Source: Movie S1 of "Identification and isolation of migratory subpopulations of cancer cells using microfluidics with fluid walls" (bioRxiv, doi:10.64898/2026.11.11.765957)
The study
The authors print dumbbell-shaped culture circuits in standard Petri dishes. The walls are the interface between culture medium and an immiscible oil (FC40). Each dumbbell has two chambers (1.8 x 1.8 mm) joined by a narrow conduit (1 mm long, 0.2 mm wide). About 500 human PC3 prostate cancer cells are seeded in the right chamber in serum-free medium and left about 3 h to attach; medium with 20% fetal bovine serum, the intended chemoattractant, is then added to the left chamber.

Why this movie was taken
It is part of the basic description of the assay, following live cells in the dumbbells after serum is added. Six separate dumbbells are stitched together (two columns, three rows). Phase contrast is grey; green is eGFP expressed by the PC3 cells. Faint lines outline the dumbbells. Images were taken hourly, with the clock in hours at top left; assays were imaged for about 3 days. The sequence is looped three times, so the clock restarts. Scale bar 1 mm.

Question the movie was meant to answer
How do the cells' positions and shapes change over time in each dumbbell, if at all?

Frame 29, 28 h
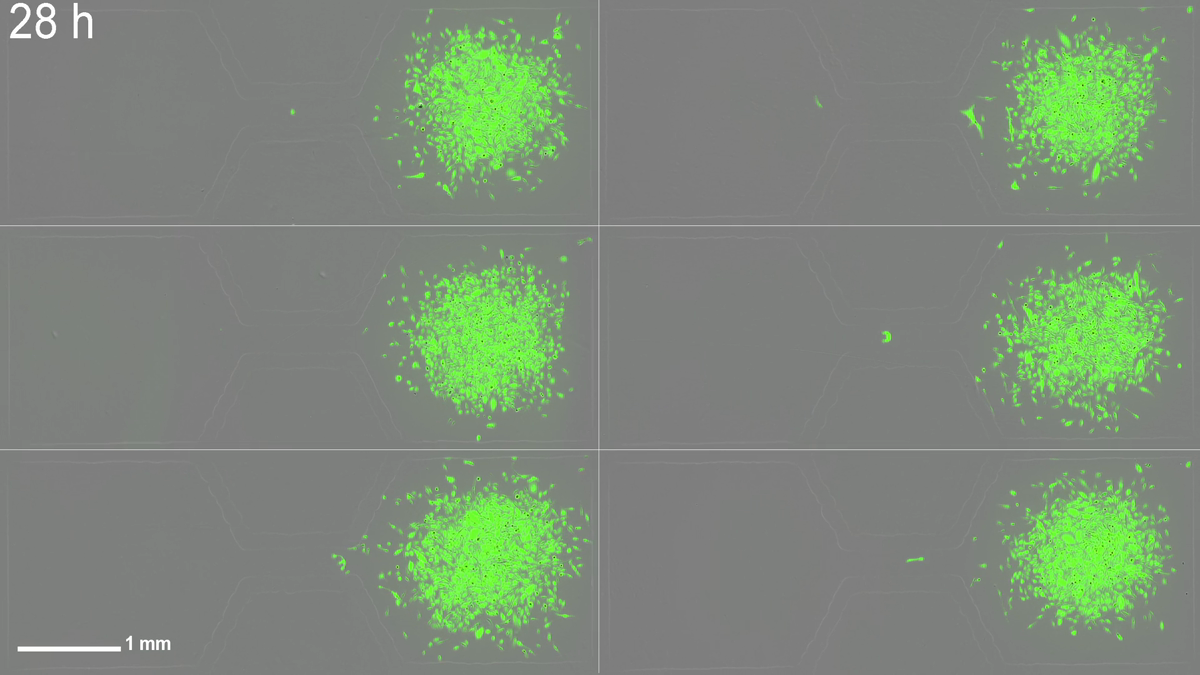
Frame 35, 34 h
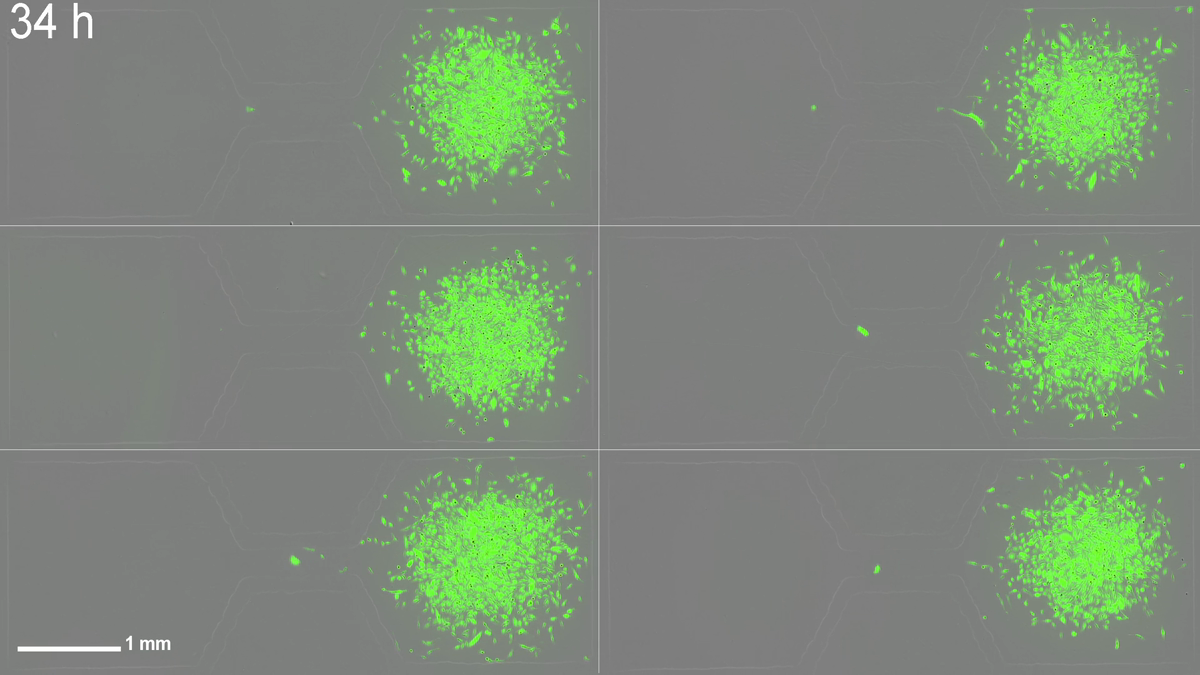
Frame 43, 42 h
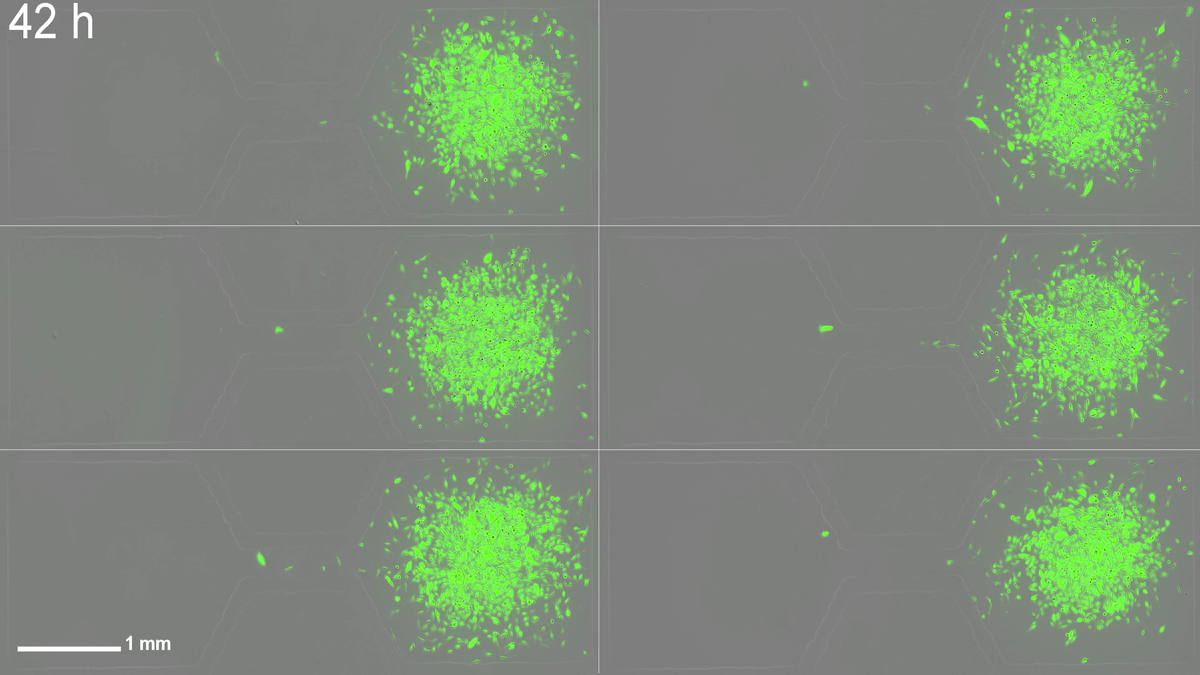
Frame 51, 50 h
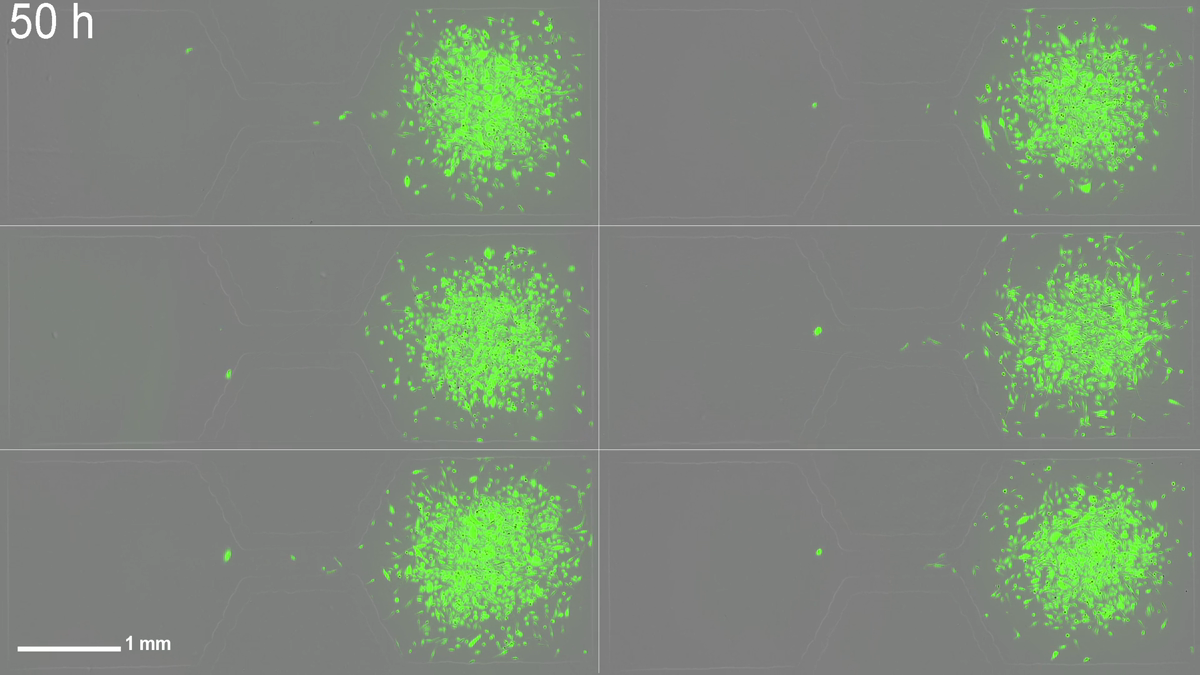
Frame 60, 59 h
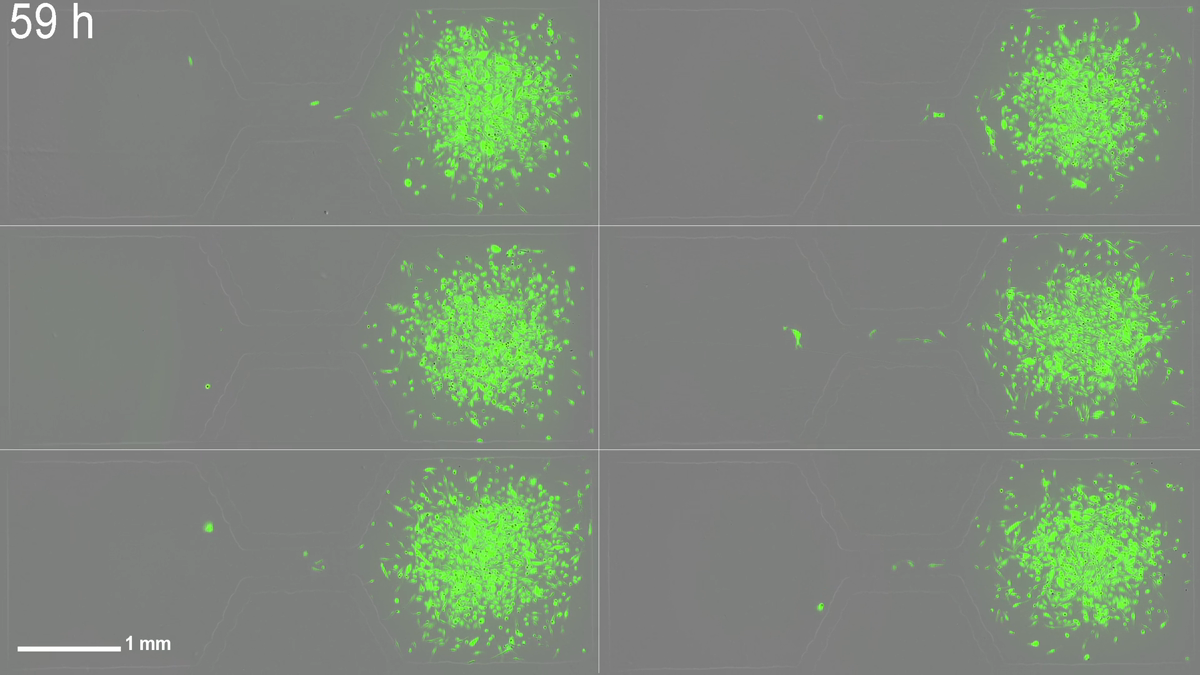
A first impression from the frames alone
Pioneers cross the conduit, then collect in one shallow zone at the mouth of the serum chamber. Seen: the top-right pioneer reaches the serum chamber mouth by 28 h after crossing at 85-180 µm/h, then stays within a few tenths of a mm along the conduit axis for the remaining 38 h, although it still moves sideways. The other leaders exit between about 35 and 50 h, yet by 66 h all six lie within about 0.3 mm of each other along the axis, roughly 0.2-0.5 mm past the exit by eye from the contact sheets, in the tapering part of a 1.8 mm chamber. The top-right stop precedes the general slowing of the patches, so global arrest does not explain it. Known: a diffusion gradient is steep in a narrow link and much shallower where the path widens. Inference: cells may read gradient steepness and stop where it vanishes, may meet a saturating serum level, or may respond to a change in medium depth or substrate coating. The bottom-left leader still creeps deeper and late leaders had less time, so part of the convergence could be coincidence.

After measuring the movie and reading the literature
Six cancer cells lose direction after channel exit
In all six filmed chambers the first prostate cancer cell to cross a narrow channel towards serum travelled steadily inside it, then within hours of leaving it two cells nearly halted and four wandered, so that all six ended within about half a millimetre of the exit; why is untested.

What cannot be tested comes first: no movie shows leaders after exit without serum, with equal serum or in a deeper conduit, so the cause is open.

Six PC3 leaders, one per dumbbell, were tracked hourly. The position claim holds in 6 of 6: at 66 h they lie 247-507 um past the exit, within 260 um of each other, and none passed 544 um.

'Stop' is too strong. Two of six (TL, ML) nearly halt. Four of six keep moving at 24-77 um/h; BR backs to about 100 um from the exit before advancing again. What changes is direction. Before exit 75-100% of the path was axial in all six. For about 6 h after exit all six still advanced, at 31-55 um/h, so the change lies some 0.2-0.35 mm inside the chamber. After that the axial share was below one half in 11 of 16 cell-windows, but 0.61-0.84 in the other five.

An unbiased persistent walk with each cell's own later steps is not rejected in 6 of 6 (p 0.27-0.85), while continued conduit velocity would have carried them 0.7-4.3 mm. A special stopping zone is therefore unnecessary, though not excluded. The test is weak: it is fitted to its own data, and five of six net moves were inward (combined z about 1.6 by hand).

Place or time? At 36-44 h leaders in the conduit advanced at 66 um/h and those deeper than 200 um at 17; at 44-52 h, 60 against 5, the conduit value coming from two cells. Against this, followers inside the conduit advanced at only 6-12 um/h, no faster than late chamber leaders at 8.8. Late slowing probably contributes. Leaders were also chosen for having crossed.

The other movies add two apparently new dumbbells, both with the leader near the mouth, one only just out. The rest reshow the same cells.

The paper says diffusion gradients exist only within the conduit and estimates its depth at 1.3 um, with a much taller chamber. A chemical and a mechanical cue thus end together and cannot be told apart here. Figures 4, 5 and 6 show cells past the exit, but in the parts opened nothing describes or plots their motion there. Figures 1-3 and five supplementary figures were not opened as images.

The nearest paper opened links persistence to entering confinement in macrophages; another links direction to local steepness. What remains is a description of six cells: real, ordinary and a new case of a known kind. Tracking the authors' existing no-serum controls after exit would be the useful next step.

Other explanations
1. Time-dependent slowing (ageing culture, decaying cue), about 15% as main cause, likely a contributor. For: followers in the conduit at 44-67 h are slow, and match chamber leaders at 52-67 h. Against: leaders differ by place at the same clock, though at 44-52 h this rests on two conduit cells; TR lost bias by about 31 h while four other leaders were still crossing; gradient calculated to last about 9 d.
2. Active stopping zone (steepness reading, saturating serum, coating or depth edge), about 10%. For: 2 of 6 nearly halt, all six end in a 260 um band. Against: 4 of 6 keep moving, BR retreats and returns, random walk not rejected in 6 of 6.
3. Selection and regression to the mean (leaders picked for having crossed), certainly present, sole cause about 8%. Against: bias fell after exit in 6 of 6 across exit times of 25-47 h.
4. Opening of the side walls alone: leaders moved sideways after exit. Not separable from the lead explanation.
5. Imaging or tracking artefact, about 2%: walls static, cells visible in raw crops.

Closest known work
Nearest opened: PMC12264731 (keyword passages). Macrophages entering 2D confinement migrate persistently without an applied gradient; unconfined or injected ones are more random. Same: persistence tied to confinement. Differs: entry not exit, macrophages, agarose. Left as new: only the description of six PC3 leaders after leaving a fluid-walled conduit, with no cause shown.
PMC9185686 (keyword passages): in a fluid-walled circuit macrophages chemotax most where C5a is steepest and accumulate along the gradient's centre line. Same: direction follows local gradient. Differs: flow-made lateral gradient, no exit.
PMC12140350 (keyword passages): neutrophils under an oil-medium interface; pioneers slower than followers. Here followers are slower, which goes against a simple reading of interface resistance to pioneers.
PMC11189932 (keyword passages): gradient theory for fluid-walled conduits.
PMC3261140, PMC3112217: search summaries only, not opened.
None of the search summaries described cells after exit in this geometry; ten searches of open papers cannot show absence.

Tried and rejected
First tracker took false starts and crashed on BL; replaced in a check. Bias lost exactly at the exit line: rejected, all six still advance for about 6 h. All leaders stopping: rejected, 4 of 6 keep moving. Global arrest as sole cause: not favoured for leaders, kept as contributor because followers are slow. S2, S3, S6 as replicates: rejected, same dumbbells. S4/S5 depths in mm: not used, their scale bar gives a 0.78 mm conduit.

